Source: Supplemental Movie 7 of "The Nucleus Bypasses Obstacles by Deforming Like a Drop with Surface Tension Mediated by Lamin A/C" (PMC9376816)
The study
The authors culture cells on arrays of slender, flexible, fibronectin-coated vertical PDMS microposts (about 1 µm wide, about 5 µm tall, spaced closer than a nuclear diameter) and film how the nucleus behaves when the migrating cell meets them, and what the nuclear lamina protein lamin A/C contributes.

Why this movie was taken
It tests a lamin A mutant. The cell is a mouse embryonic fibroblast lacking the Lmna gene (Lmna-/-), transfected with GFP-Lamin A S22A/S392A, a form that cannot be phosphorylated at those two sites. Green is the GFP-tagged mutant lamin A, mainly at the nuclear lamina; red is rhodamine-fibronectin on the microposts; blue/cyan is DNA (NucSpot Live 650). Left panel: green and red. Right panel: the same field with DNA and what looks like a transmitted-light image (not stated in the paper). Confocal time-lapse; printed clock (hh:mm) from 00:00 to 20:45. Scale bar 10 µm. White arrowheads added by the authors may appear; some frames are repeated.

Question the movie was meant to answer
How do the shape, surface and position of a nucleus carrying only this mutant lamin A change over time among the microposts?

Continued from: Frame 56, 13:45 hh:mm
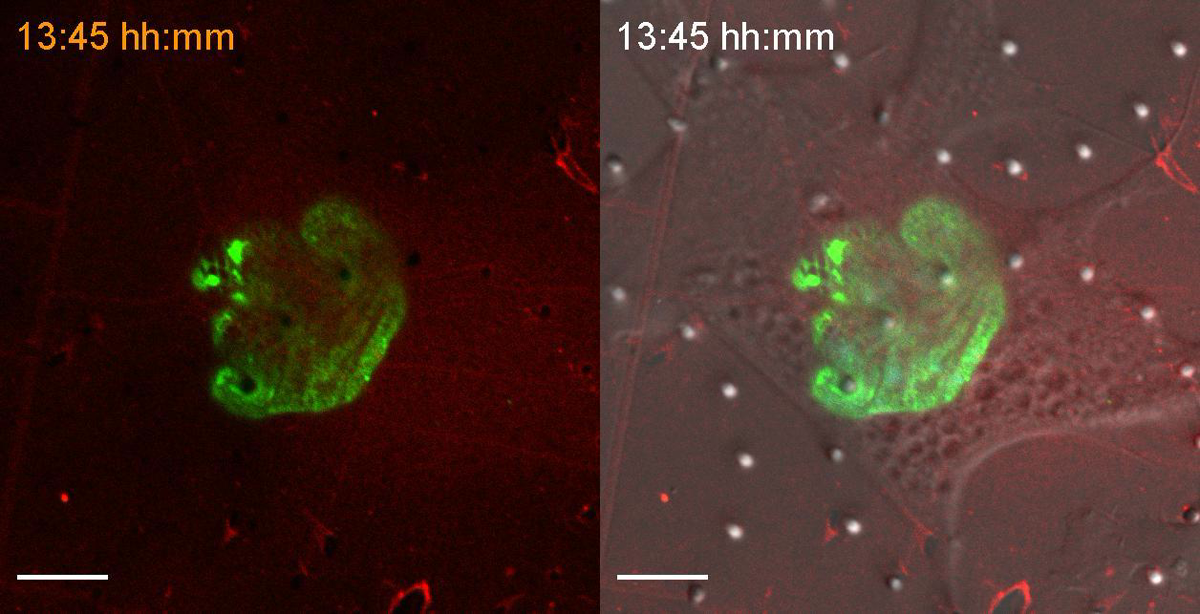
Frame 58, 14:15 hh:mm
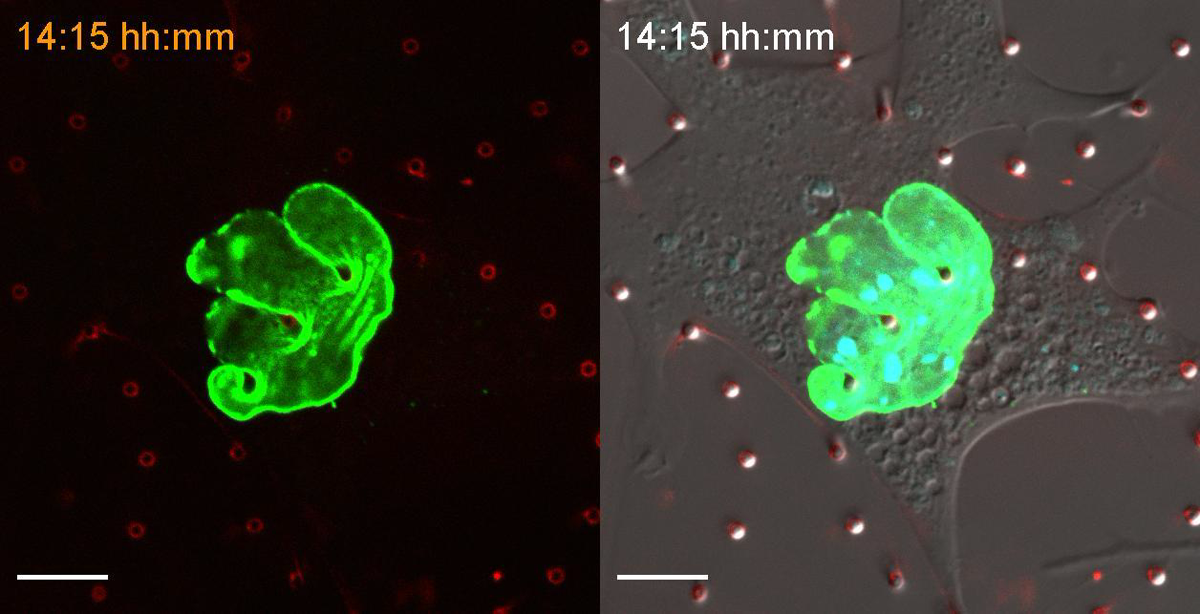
The nucleus inches farther into the array, tightening around the posts it has engulfed. The far lobe advances nearly 2 µm and bends toward its neighbour, while the rear edge and its nearby chromocenters move only about 1 µm. At mid-nuclear focus, two continuous GFP-lamin A-lined clefts run inward to the far and middle posts, and the finger almost encircles the third. This is local obstruction while cytoskeletal force, probably aided by the still-retracting tail, pushes the rest past.

The rear ridges seen at the basal surface reappear here as parallel lamin lines inside the nucleus, fanning from the far post. They are therefore probably deep folds of the envelope rather than shallow basal grooves, as an assembled lamina under compression would form.

The two lobes with clumps now show a broken, patchy lamin rim, weakening the earlier argument for an intact edge. Chromocenters stay compact and none spill out, so the gaps show uneven lamina but no demonstrated rupture.

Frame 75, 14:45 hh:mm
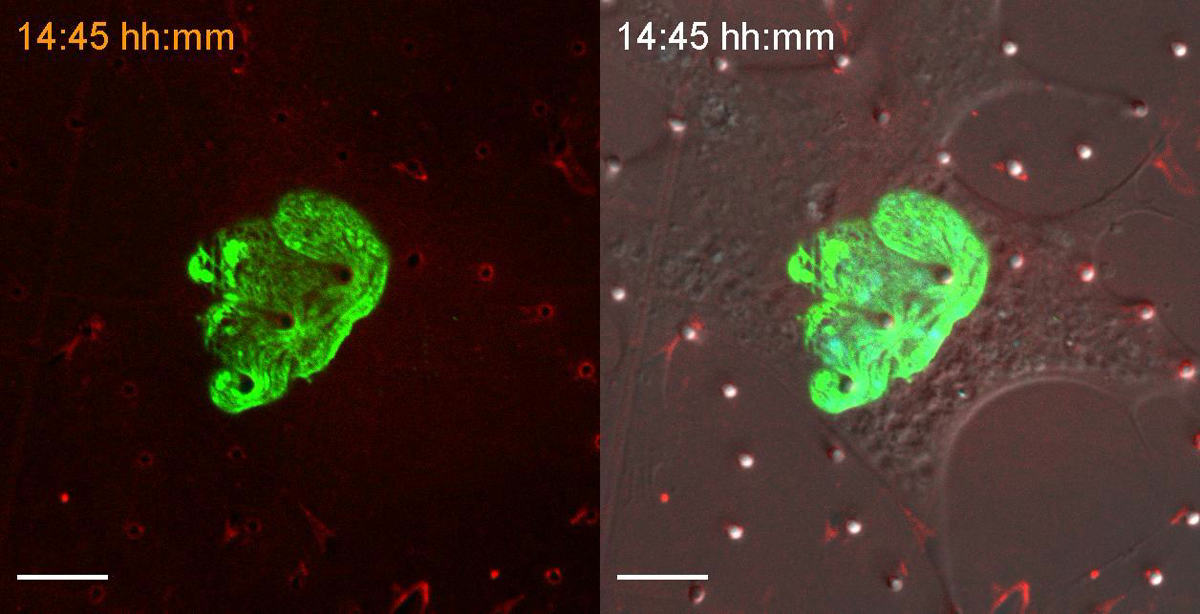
The nucleus now herniates through the weak lamina at its leading lobes, as compression against the posts continues. At 14:30, with the focus at mid-nucleus, rounded bulges holding dim GFP-lamin A but no bright lamin rim protrude beyond the broken edge. The clearest, arrowed by the authors, is about 3 µm wide and sits on the lamin-poor lobe between the middle and third posts; a fainter one lies beside the far lobe. Their GFP is about as dim as nucleoplasm, so nucleoplasm and membrane have probably been pushed out where lamin is missing, by pressure from rear contraction. At least some gaps are therefore real openings in the lamina.

The rear flank moves in by about 1–3 µm, and lamin folds converge on the far and middle posts, so an assembled lamina can buckle at the rear yet fail at the front.

By 14:45, when the authors label a rupture, the bulges are no longer seen and the nuclear cross-section is about 15% smaller. Focus has also dropped to the floor, which affects both observations, so bursting is plausible rather than shown. Lamin strands still bridge the clumps, as they did at 14:00. Without a leakage reporter, membrane rupture cannot be separated from lamina failure.

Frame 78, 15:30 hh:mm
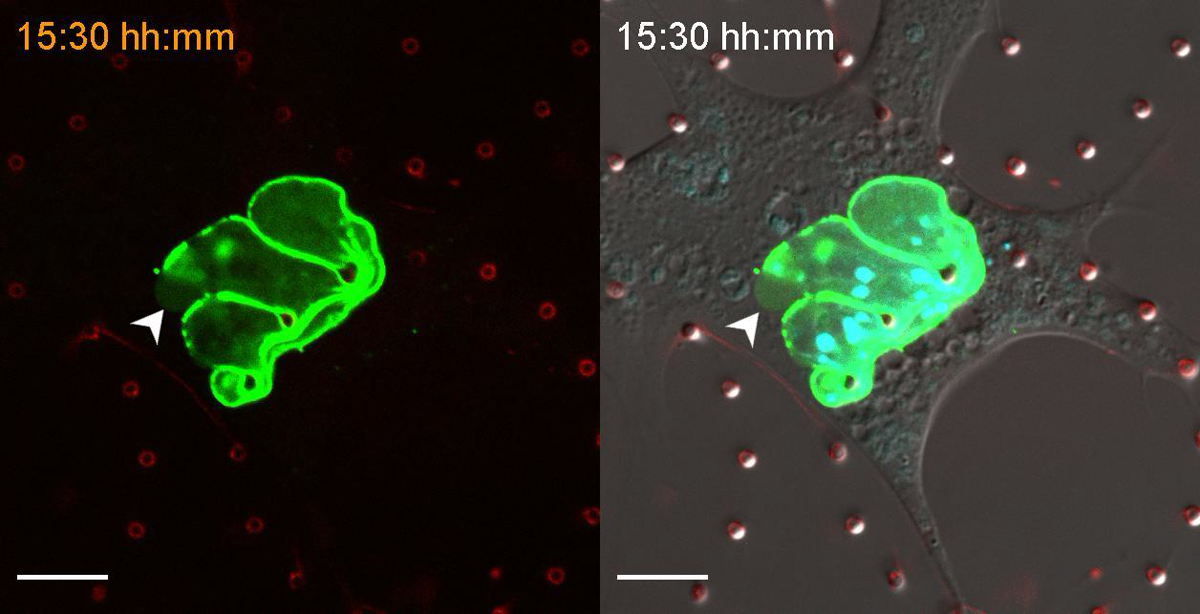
The nucleus herniates again, this time from the tip of the clump-bearing middle lobe, next to the lobe that bulged first. At 15:15, with focus back at mid-nucleus, the earlier bulge is absent and the nuclear cross-section is still about 10% smaller than at 14:30, so that bulge probably did collapse, by bursting or retracting. By 15:30 a new bulge, arrowed by the authors and about 3–4 µm across, fills the gap beside the thick lamin patch. It contains dim GFP-lamin A but no bright rim or chromocenters, as expected if nucleoplasm and membrane bulge out while bulk chromatin stays behind. The nucleus can therefore still push out a bulge an hour after the first, which suggests that any earlier breach had resealed enough to hold pressure, though no leakage reporter tests this.

The cell margin behind retracts about 3 µm by 15:00 and the tail narrows, so rear contraction probably sustains that pressure. The lobes extend roughly 2–3 µm farther past the engulfed posts, though focal depth affects that figure. Their leading rims are broken into lamin segments, while surplus lamina remains folded along the rear: expansion stretches one face as compression buckles the other.

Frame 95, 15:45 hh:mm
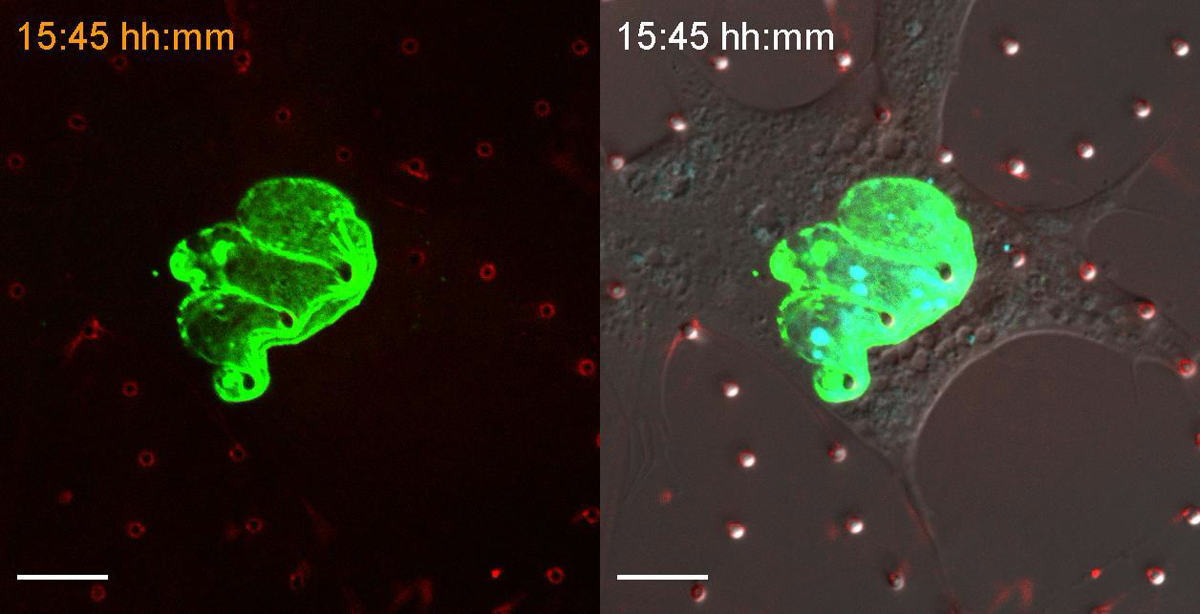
The nucleus loses its second hernia within 15 minutes, and the tip of the middle lobe crumples with it. The dim bulge is gone, the tip has drawn back about 1–2 µm, and the thick GFP-lamin A patch has curled into bright clumps around dark gaps. The nuclear cross-section falls by about 8%, more than the bulge itself occupied, and the authors label this a rupture. Sudden venting of nucleoplasm would explain the deflation and the slack, folding lamina. Focus has also dropped somewhat, mottling the lobes, but the tip's changed outline is hard to explain by defocus alone.

A lamin-positive speck that bordered the bulge stays put as the tip recedes, and now stands clear in the cytoplasm. It could be a fragment left behind, but similar GFP-positive specks drifted through this cytoplasm from the first frame, so its origin is uncertain. No GFP cloud appears outside, which is weak evidence against leakage because this lamin is mostly polymerised. Chromocenters stay compact and inside.

The rear edge moves in by roughly 0.5–1 µm, so compression continues. Two neighbouring lamin-poor lobes have now swelled and collapsed in turn, which favours local failure at more than one weak site.

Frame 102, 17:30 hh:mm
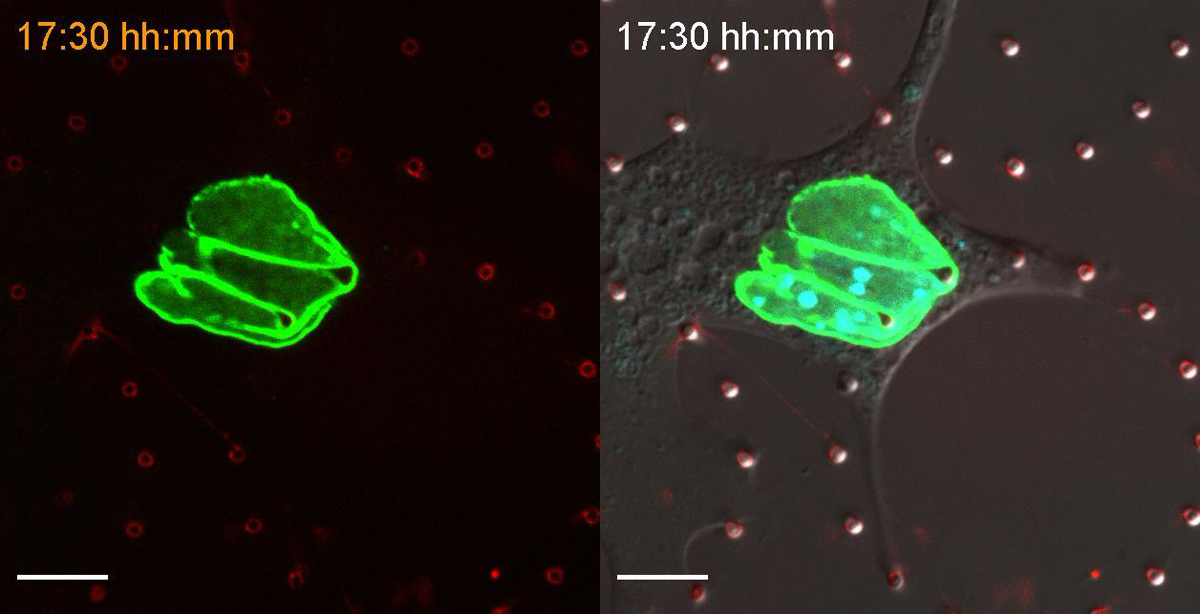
The nucleus frees itself from the third post, stretches forward around the two that still hold it, and herniates once more. The finger stays hooked until 16:15, slips off as a thin tail at 16:30 and is gone by 16:45, leaving a smooth flank. Its lobe becomes the longest, its tip advancing about 4 µm and carrying chromocenters with it, while those in the middle lobe and near the rear barely shift. This local flow probably followed loss of one anchor under continued rear contraction: the tail narrows and, by 17:30, the rear lamina tapers tightly over the far post.

The freed lobe, which had bulged first, replaces its patchy front with a bright, continuous GFP-lamin A rim with an inward fold by 17:15, so assembled mutant lamin can still be redistributed, probably using the finger's slack. The middle lobe's tip remains lamin-poor, and by 17:30 a dim, rimless bulge about 3–4 µm across swells from it, as faint as the two the authors arrowed. This tip has therefore failed at least twice.

The lamin-positive speck moves about 13 µm away through the cytoplasm by 16:45; free transport does not reveal whether it came from the nucleus.

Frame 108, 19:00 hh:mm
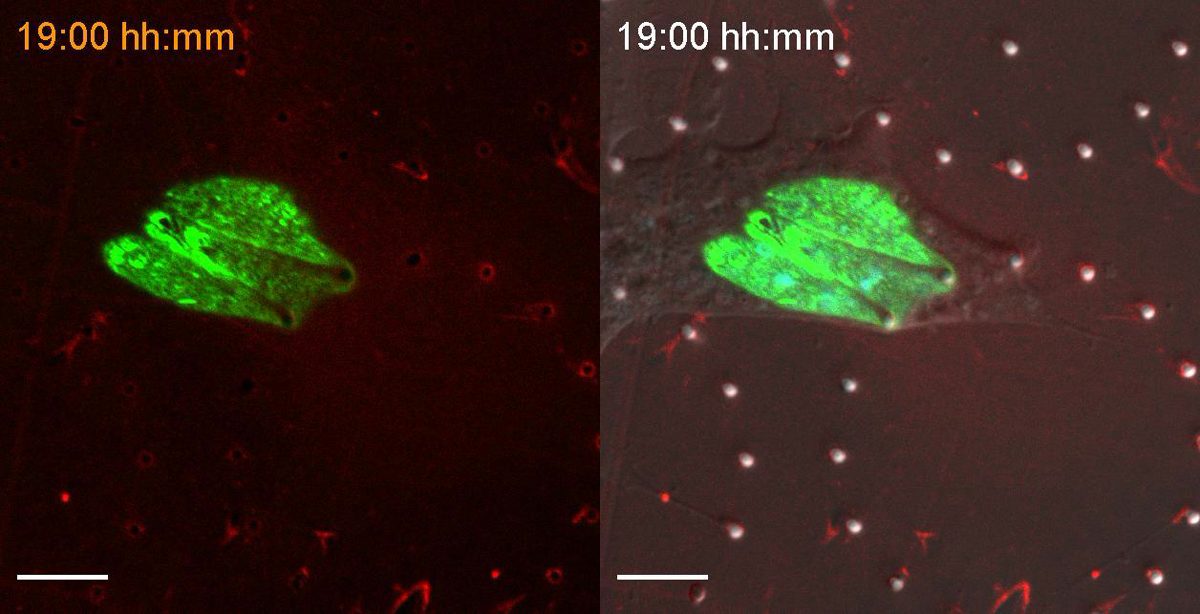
The nucleus slides almost past its last two posts, its rear stretched between them as its lobes lengthen ahead. The push coincides with detachment of the cell's tail: it leaves its distant anchor by 17:45 and a nearer post by 18:00, and the margin straightens along the nucleus. The bulge of folded lamina behind the middle post disappears, leaving a single taut, concave rim between the two posts by 18:15. Rear contraction and released tail tension probably drive this. The longest lobe advances about 3–4 µm, its chromocenters about the same, while those near the far post barely move, so the nucleus elongates around fixed rear loops.

The dim bulge at the middle lobe's tip is gone by 18:15. At 18:15–18:30, in mid-nuclear focus, that tip has a continuous GFP-lamin A rim, so its lamin gap has closed at this level, probably by redistribution of slack lamina. The nuclear cross-section does not fall, so this bulge may have been drawn back in or covered, with no sign here of bursting. A dark pocket remains inside, and loops around gaps persist basally, so repair is incomplete or local. No new hernia appears; later mottling and dimming follow focus.

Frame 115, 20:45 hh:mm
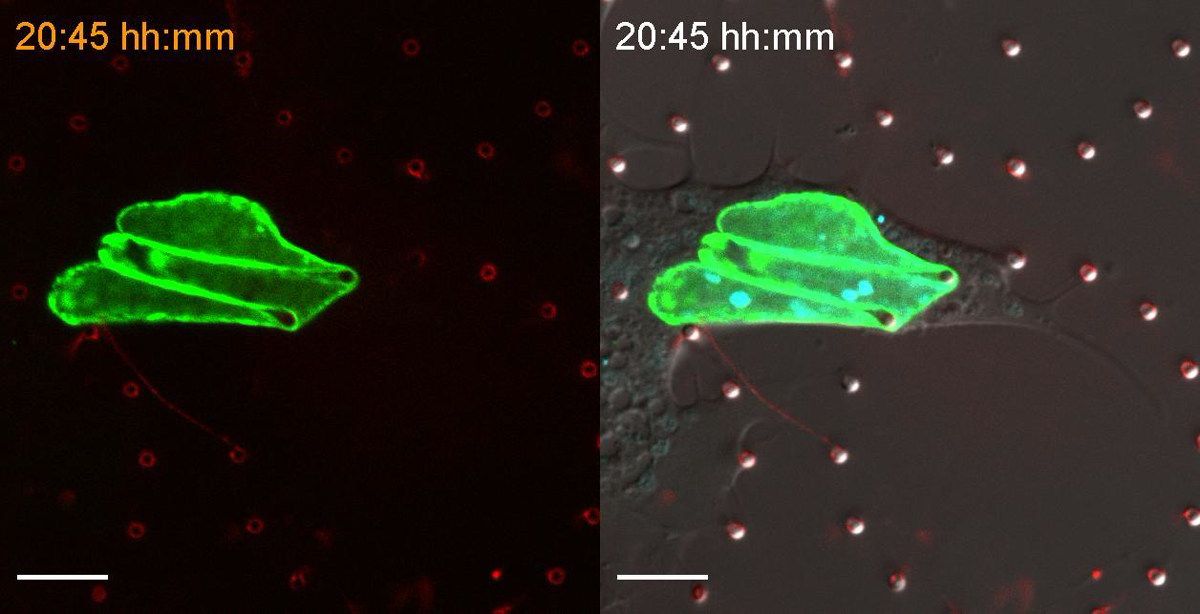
The nucleus stretches further ahead without escaping its last two posts. Its rear lamina stays looped around both, and the concave rim between them pulls almost straight by 20:45. The longest lobe advances about 6 µm, mostly after 19:30, and its large chromocenter moves about 5 µm. A chromocenter pair near the posts shifts much less, so the lobe elongates around a fixed rear. Its outer flank changes from convex to straight along the cell margin, which is taut between two posts, suggesting lateral squeezing; forward pulling could also contribute.

The clefts are now long, closed seams lined by GFP-lamin A, so the assembled mutant lamina permits extreme deformation. Loops around rounded, lamin-poor gaps appear basally in the advancing tip by 20:15, showing renewed unevenness where the front had looked repaired. At mid-nuclear level the rim is knobby but largely continuous, with no new hernia.

A DNA-dye speck without visible lamin lies beside the far lobe, faintly from 19:45 and clearly by 20:30. Such specks were already in this cell's cytoplasm from about 12:00, before any hernia, so dye held in a vesicle is likelier than chromatin expelled by a rupture, though its origin is not visible.

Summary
In this fibroblast, cytoskeletal forces probably move the nucleus while microposts obstruct it locally, so lobes pass between posts and leave lamin-lined clefts behind. The nucleus began wrapped around three posts (00:00), backed out unevenly, and was nearly free by 07:45, still carrying an empty cleft. After 09:15 it reversed into the array and was wrapped around three posts, two of them new, by 11:30. From 12:00 to 15:45 its smooth rear edge was driven toward the posts as the cell margin behind it retracted. The mutant lamina folded at the rear while the leading lobes became lamin-poor. Dim, rimless hernias appeared on two neighbouring lobes, at 14:30 and 15:30, and each was lost by the next frame, where the authors mark ruptures. An unmarked third swelled from the second lobe at 17:30 and was gone by 18:15. The nucleus unhooked from one post by 16:45 and the tail detached around 18:00. By 20:45 its lobes had elongated forward, with the rear still looped around two posts. Chromocenters stayed compact and no mitosis occurred.

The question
The movie answers this partly. It shows clearly that a nucleus carrying this mutant lamin A can indent deeply, partly recover, move in both directions and become extremely elongated (00:00, 07:45, 11:30, 20:45). Its surface changes from smooth to folded at the rear and patchy at the front, with herniation (13:00, 14:30, 15:30, 17:30) and later partial restoration of the rim (18:15). At similar focus its cross-section shrinks from about 550 to 330 µm² between 11:30 and 17:15. The authors infer rupture from such a decrease, and steps of about 10% do accompany the two arrowed hernias; but a larger fall came before 13:15 without any bulge seen, so area alone is not specific to bursting. The nucleus never settles: it leaves the posts, returns, and ends still caught on two, consistent with the authors' description that this mutant did not prevent entanglement. In the study's companion movie of wild-type GFP-lamin A, one nucleus kept a smooth oval outline over 6.5 hours, sealed its clefts and passed posts without a visible hernia. These are single cells filmed for different times, so the contrast cannot by itself be assigned to the blocked phosphorylation; expression level may also matter. Focus changes limit measurements of surface and brightness.

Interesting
1. Hernias came from two adjacent lamin-poor lobes, and the clump-bearing one, which earlier probably carried the small DNA-containing body, bulged twice (15:30, 17:30). An old defect may have become a lasting weak point. Recurrence on that lobe is clear; the lineage and membrane rupture are uncertain. In other mouse fibroblasts, S22A lamin A, scarce in the nucleoplasm, failed to gather at laser-made ruptures (PMC9617480), so poor patching is a possible reason. Test with an NLS reporter, cGAS or BAF, and lamin B imaging, against wild-type lamin A.

2. The lamina buckled at the rear while thinning at the front, and the front rim later closed in places. A phosphorylation-blocked lamina might therefore redistribute by unfolding or sliding, or new lamin might fill gaps. The polarity is fairly certain; the mechanism is not. Test with photoconverted lamin, FRAP and volumetric imaging, and with myosin inhibition for the compression.

3. An indentation outlasted its post (07:45–09:00), suggesting slow lamina relaxation or cytoskeletal filaments holding the cleft. The persistence is clear; its cause is a guess. Compare relaxation in wild-type, phosphomimetic and Lmna-/- nuclei, with actin, microtubule and vimentin imaging and LINC disruption.

